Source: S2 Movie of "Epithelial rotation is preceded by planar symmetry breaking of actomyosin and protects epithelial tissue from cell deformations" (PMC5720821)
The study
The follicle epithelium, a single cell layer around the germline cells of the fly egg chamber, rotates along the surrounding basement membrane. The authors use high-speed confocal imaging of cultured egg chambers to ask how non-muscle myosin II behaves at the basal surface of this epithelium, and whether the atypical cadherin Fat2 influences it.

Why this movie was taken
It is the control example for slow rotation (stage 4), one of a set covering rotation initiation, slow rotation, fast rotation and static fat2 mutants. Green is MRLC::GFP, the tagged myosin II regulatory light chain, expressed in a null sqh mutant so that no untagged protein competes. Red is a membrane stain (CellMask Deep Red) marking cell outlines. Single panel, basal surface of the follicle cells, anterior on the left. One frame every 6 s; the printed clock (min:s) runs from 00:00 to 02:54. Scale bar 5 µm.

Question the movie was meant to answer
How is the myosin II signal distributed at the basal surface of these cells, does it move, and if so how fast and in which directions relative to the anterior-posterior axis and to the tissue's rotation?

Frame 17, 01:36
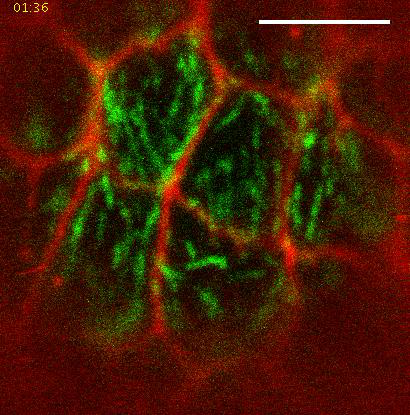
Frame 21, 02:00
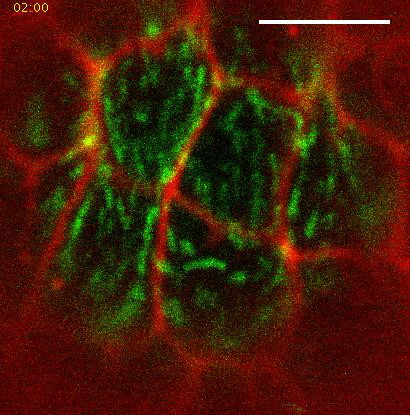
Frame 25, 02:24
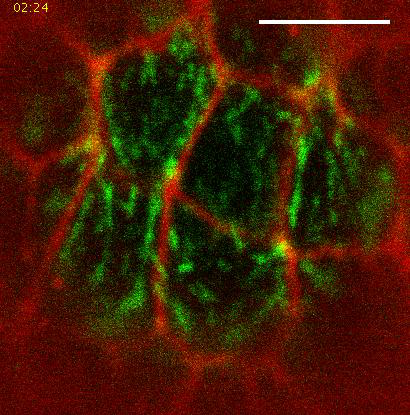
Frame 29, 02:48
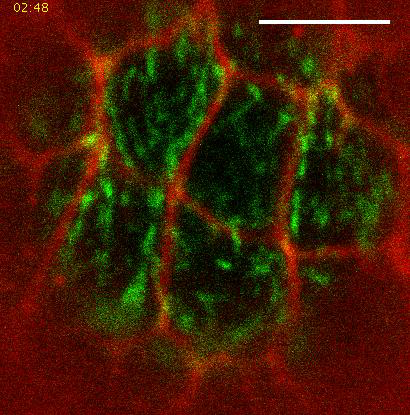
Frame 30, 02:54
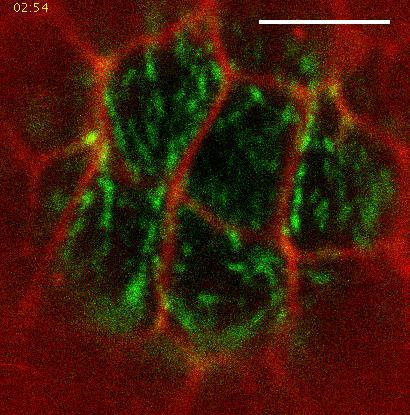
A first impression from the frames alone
Front/rear cell interfaces lose membrane contrast while lateral interfaces stay crisp, and a myosin-poor band opens between the two anterior cells. Seen: the sharp line between the two anterior cells becomes a wide, dim membrane-dye wedge. It contains little MRLC::GFP and is bordered by the curved lower limit of the upper cell's strings. The posterior part of the central/lower boundary and the top of the central cell also appear fainter late on, while the boundaries running across the AP axis stay bright. Established: follicle cells extend leading-edge protrusions under or over the cell ahead, and lamellipodia are usually poor in myosin filaments. Inference: overlapping leading-edge membrane sheets may spread here just as net advance slows. The notes raised only the first boundary; a shared orientation would argue against purely local defocus.

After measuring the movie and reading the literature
One cell border blurs, not all front borders
In a slowly rotating fly egg chamber, one of eleven measured cell borders faded and spread over three minutes, but front/rear borders as a group faded no more than side borders, so the movie shows no general front-rear effect.

The decisive tests, a z-stack and a mosaic membrane label, cannot be run: each frame is one plane. The test that could be run, comparing all borders by orientation, came out against the finding.

As follicle cells crawl around the egg chamber, each can push a thin sheet forward at the cell ahead. The first reader saw front/rear borders lose contrast, with a myosin-poor band between the two anterior cells, and proposed sheets spreading as the tissue slows.

One of 11 borders does this. Between the two anterior cells the membrane peak falls to 0.39 of its start and the width grows 1.52-fold; the other ten keep 0.62-1.05 of their peak and have width ratios of 0.77-1.11. A fit without alignment agrees, and the band is plain by eye. The tissue moves up and slows after about frame 17, so this is the front border of the lower-left cell. But its peak loss starts within about half a minute, before the slowing; only the widening is late.

The generalisation fails in this sample. Mean peak retention is 0.77 for six AP-parallel and 0.73 for five lateral borders (difference 0.03, interval -0.16 to +0.22). The central/lower border, named in the finding, narrows. A modest effect could be missed. In the fast control three of three AP-parallel borders stay sharp; in the static fat2 mutant the AP-perpendicular borders are the wide ones.

The myosin-poor band is weak: a dip exists from the start, is deepest around frames 25-27, and its width has no trend.

Dye is lost over time, and the central cells darken while new corners sharpen at the lower edge, suggesting a more basal section. Integrated dye at the faded border falls no more than at sharp neighbours (0.56 against 0.50 and 0.61), so the membrane seems spread, not added to. The final band is symmetric, though it widens first on the side of the cell ahead, which a forward sheet would also do. Nor does fading follow local background loss across borders. I favour a local slant, with a sheet as a serious rival; neither is shown.

None of the source paper's figures or S1 Text measures border width. Membrane extensions in the same dye were later measured as a population (PMC9576270). What is left is one unexplained border in one movie.

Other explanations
1) Leading-edge sheet of the lower-left anterior cell under the rear of the upper cell, about 32%. FOR: tissue moves up, so A is that cell's front border; widening first on the upper-cell side; membrane extensions in the migration direction are established here (PMC9576270). AGAINST: no excess dye at A; final band roughly symmetric; borders B-F do not widen comparably; GFP dip not steady. UNTESTED: protrusion marker, mosaic label. 2) Dye loss or display scaling alone, about 5%: explains the general fall, not A's width (an outlier at 1.52 against 0.77-1.11). 3) Regional defocus alone, about 5%: adjacent L1, L3, L4 keep width ratios 0.85, 0.96, 0.77. 4) Coordinated front/rear spreading, about 3%: not seen in 5 of 6 AP-parallel borders nor in 3 of 3 in the fast control.

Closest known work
Nearest: PMC9576270 (passages opened). CellMask timelapses of the basal surface; bright interface regions segmented as membrane extensions, pointing mainly in the migration direction in controls, reduced and less polarised in fat2, nearly absent with CK-666. Same: tissue, dye, view, borders of varying width. Different: population measurement of wide bright regions; here one border becomes wide and dim. Left as new: nothing established, only the unexplained time course of one border. PMC12424739 (passages opened): lamellipodia and basal motility before rotation; no border contrast loss in passages read. PMC11829772 (listed only): Fat2 WIRS motifs and rotation.

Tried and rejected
Orientation effect on peak and width, 11 borders: none detected, CI -0.16 to +0.22. Peak loss explained by local background: Spearman 0.28, p=0.40, against a simple regional account. Opening GFP gap: no trend. Onset at frame 17: peak loss starts by about frame 4-6. One-sided spread: early on the upper side, symmetric at the end. Stage drift: fixed specks move up by 4 px at most, sideways by up to 7 px. Alignment artefact: column-wise fits agree for A. The same fit resolves 0.4-1.0 um widths in the control movies.

